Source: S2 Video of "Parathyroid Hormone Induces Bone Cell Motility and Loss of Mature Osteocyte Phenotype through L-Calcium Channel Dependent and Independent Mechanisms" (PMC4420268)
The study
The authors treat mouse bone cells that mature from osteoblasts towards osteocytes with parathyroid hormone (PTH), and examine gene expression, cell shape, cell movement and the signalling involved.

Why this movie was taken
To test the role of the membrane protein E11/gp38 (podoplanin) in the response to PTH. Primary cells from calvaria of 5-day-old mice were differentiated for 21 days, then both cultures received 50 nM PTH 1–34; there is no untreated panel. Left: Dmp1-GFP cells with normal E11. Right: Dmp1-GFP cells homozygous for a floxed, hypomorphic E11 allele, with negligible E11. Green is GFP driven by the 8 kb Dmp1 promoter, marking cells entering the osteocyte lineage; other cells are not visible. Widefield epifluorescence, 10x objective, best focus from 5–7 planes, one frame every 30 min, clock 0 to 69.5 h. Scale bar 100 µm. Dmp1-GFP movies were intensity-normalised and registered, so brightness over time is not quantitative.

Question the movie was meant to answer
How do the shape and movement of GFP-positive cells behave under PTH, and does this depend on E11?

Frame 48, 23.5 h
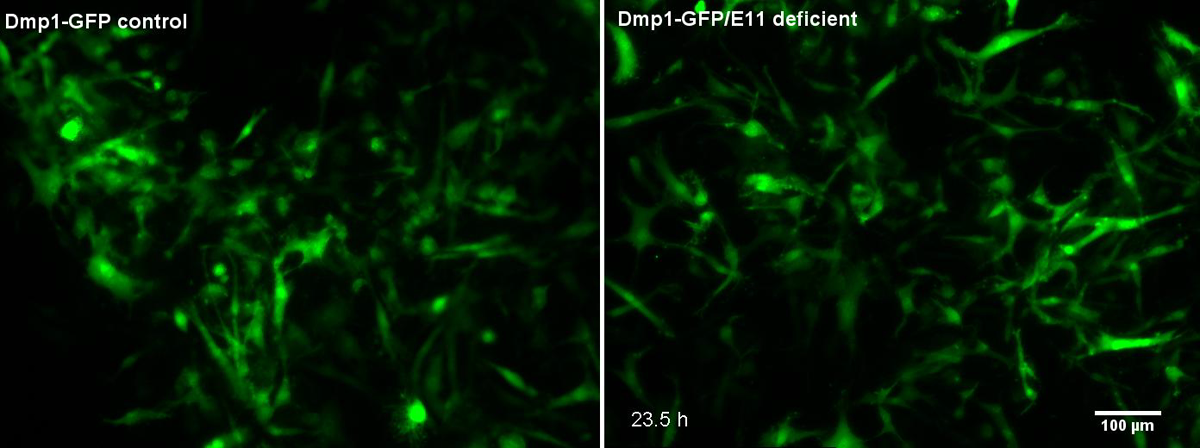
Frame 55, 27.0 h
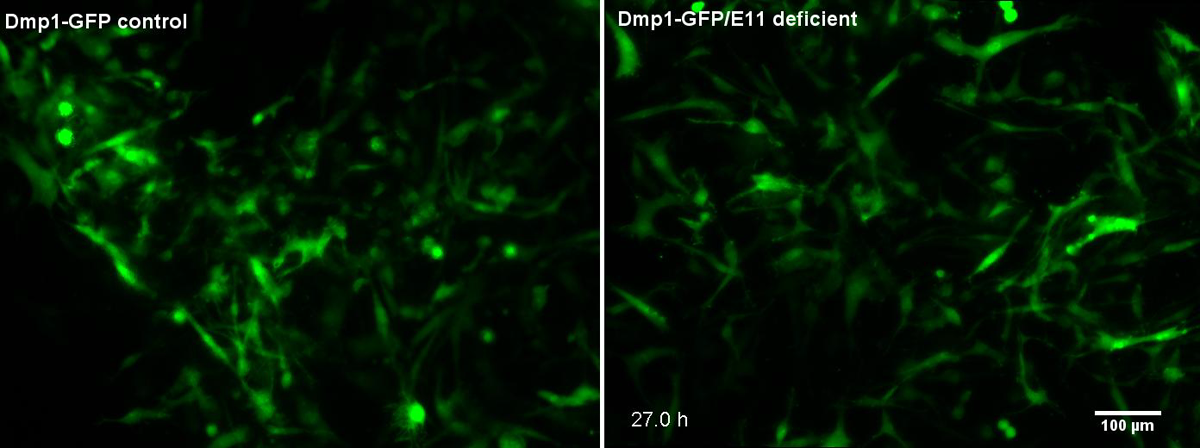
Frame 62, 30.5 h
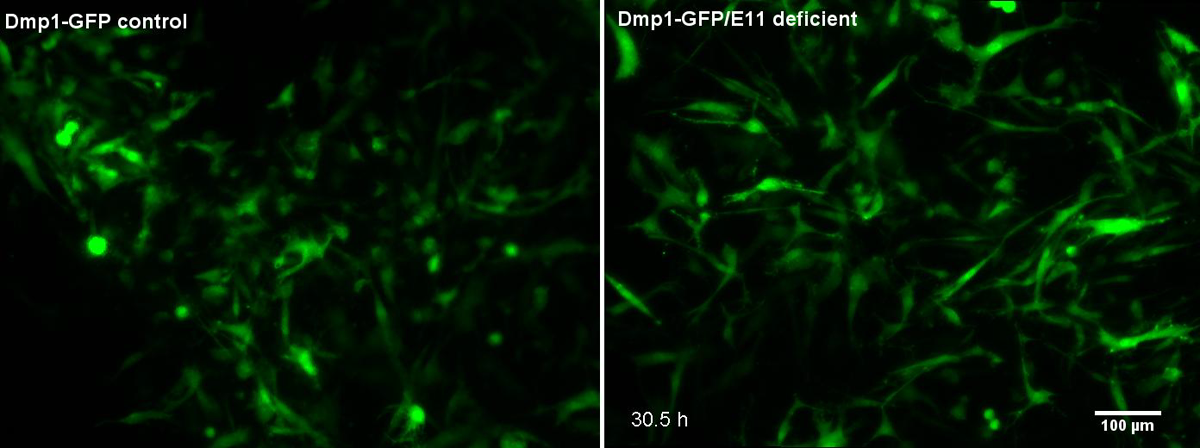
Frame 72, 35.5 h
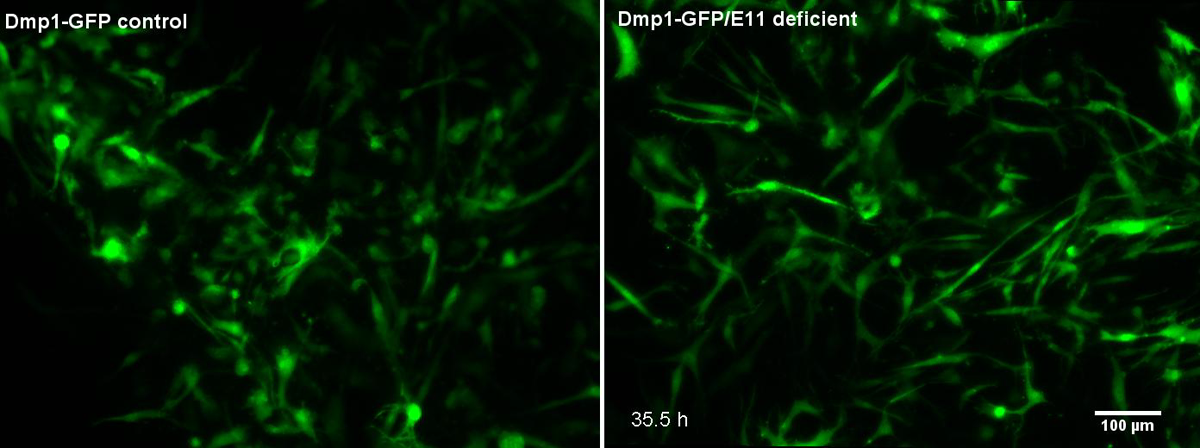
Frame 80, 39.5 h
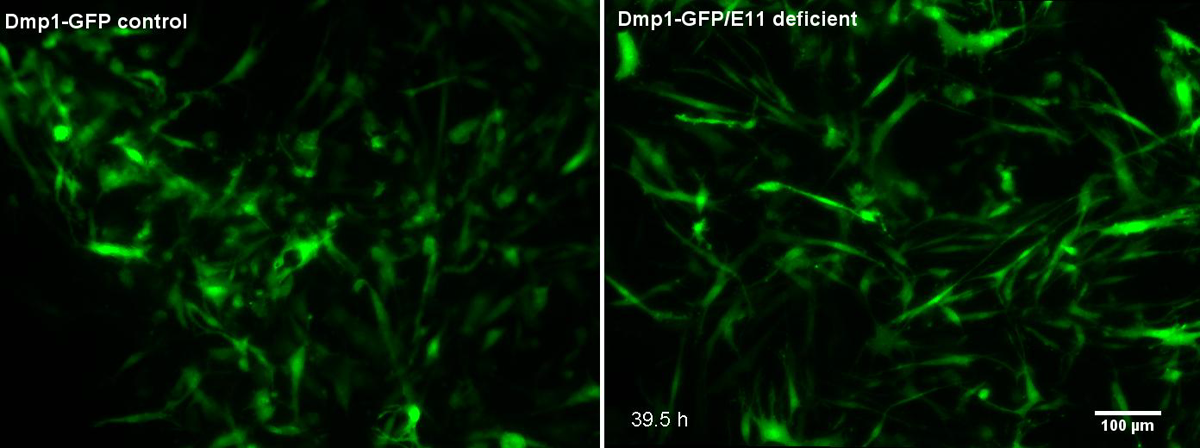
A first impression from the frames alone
A spindle collapses to a ball for over 5 h, then respreads into a spindle without visible division. Frames show the cell long at 27 h, shortened from both ends at 28 h, round by 29 h, drifting slightly, sending out points at 34.5-35.5 h and rod-like by 39.5 h. Known: mitotic rounding usually lasts about an hour and gives two cells, and apoptosis does not normally end in respreading. Inference: a temporary, non-mitotic loss of adhesion, perhaps a cAMP/PKA-type collapse or a failed mitosis, in a cell entering a lineage thought to become sessile. The background describes no such cycle. E11-deficient cells do something similar (a ball from 34.5 h is elongated by 39 h), so normal E11 is not needed to reverse it.

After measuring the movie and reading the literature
Some bone cells ball up, then spread again
In hormone-treated bone-cell cultures, seven clear cells pulled in, stayed round for about 3 to 12 hours and then spread or stretched out again, with no clear separation into two cells while round.

The tests that would settle the mechanism cannot be run here: there is no nuclear, adhesion or caspase marker and no untreated culture of similarly motile primary cells. What follows is behaviour; its cause is untested.

A bright GFP-positive cell at the edge of the left culture changes from a spindle to a ball and back. It draws in both ends, is round for about 5.5 h from 29.5 h, and is a thin rod by about 40 h. The sequence is unbroken. While round it keeps its area, does not bleb, and jumps 17-29 µm three times while its neighbour and the field hardly move. That suggests a loosely held living cell, but I measured it for this cell alone; the two E11-deficient examples stay nearly in place.

In all I found seven clear cells among 55 ball tracks viewed in four PTH panels: three with normal E11, two without, and one in each IDG-SW3 PTH panel. They stay round for about 3 to 12 h. Only the first is a thin spindle both before and after. Normal E11 is therefore not required in the two deficient cells seen. Vehicle gave 0 of 16 viewed tracks, which is too few (about p = 0.15), and an automatic score gave 2/25 there and 4/31 with diltiazem. Round cells as such are commoner without PTH. No PTH effect is shown.

None of the seven clearly separates into two while round, but the evidence against division is weak. The first ball is saturated. After it respreads, several linked bright bodies appear and later separate. A nearby GFP-positive ball apparently divides, two balls elsewhere merge to look like one, and the S1 cell is briefly two-lobed. Failed or hidden mitosis is the main rival. Against it are the long durations and the same group's count of 0 of 103 Dmp1-lineage cells arising by division. A direct cAMP collapse fits poorly: onset is 28 h into PTH, asynchronous, and cAMP and forskolin elongate cells in Fig 3.

The passages read and Figs 3 and 4 do not report the event. Interphase rounding through adhesion loss is known in HeLa cells. This is a real, small set of examples of a known kind in a new setting.

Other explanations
1. Failed, delayed or hidden mitosis, including slippage or daughters stacked in z: about 33%. For: large round ball; nearby ball becomes a figure-eight then two balls that stay round; paired balls that overlap as one; a two-lobed frame in S1; several bodies after cell A respreads. Against: duration of 3-12 h is long for mitosis without a spindle drug; 0 of 7 show clear separation while round; 0/103 divisions in a check. A nuclear marker is needed.

2. Direct PTH/cAMP collapse: about 5%. For: PTH, cAMP and forskolin all change shape in this model (Fig 3D-F). Against: about 28 h into continuous PTH, asynchronous, and those agents give elongated cells at 48 h. No inhibitor was tested on this event.

3. Imaging stress or phototoxicity: about 4%, not testable without an unexposed culture.

4. Identity swap or artefact: about 2%. Every frame was seen and there is no field jump. Frame 76 has inverted saturated centres but lies after respreading.

5. Apoptosis: about 1% for cell A, which respreads without blebbing; other balls were not assessed.

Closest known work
Nearest opened: PMC10165398 (passages). Interphase cells round after partial adhesion loss and can respread. Same: form and reversibility. Differs: HeLa cells, enzyme-triggered, over minutes.

PMC6759523 (opened, passages): same group, motile Dmp1-Cre/tdTomato calvarial cells, 0/103 arising by division; no rounding-respreading cycle in the passages read; no PTH.

PMC4420268 (source, opened, passages): PTH elongation and motility.

Not opened, search abstracts only: PMC7614879 (mitotic rounding and respreading), PMC3006339 and PMC7098889 (slippage after mitotic arrest), PMC3765403 (Dmp1-GFP cells migrate and lose GFP).

What is left as new: seven spontaneous, hours-long examples in Dmp1-GFP cells in PTH cultures, cause unknown. Older reports of PTH-induced osteoblast retraction are from memory and were not found by search.

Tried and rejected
- Registration jitter as the cause of ball drift: rejected.
- Cell swap: rejected by consecutive frames.
- GFP budget as a test of division: uninformative.
- Counting all round objects: goes against a simple 'PTH makes balls' reading; vehicle has 12.4 per frame, PTH 4.8, and PTH+diltiazem 14.1 against 7.1 with PTH, because untreated IDG-SW3 cells are round.
- Automatic before/after score: rough only; misses a clear case and has false positives, and vehicle and diltiazem are not zero.
- An earlier idea that diltiazem blocks re-extension: dropped; it rested on one cell, against 4/31 automatic calls.
- First census printed nothing and was rewritten.

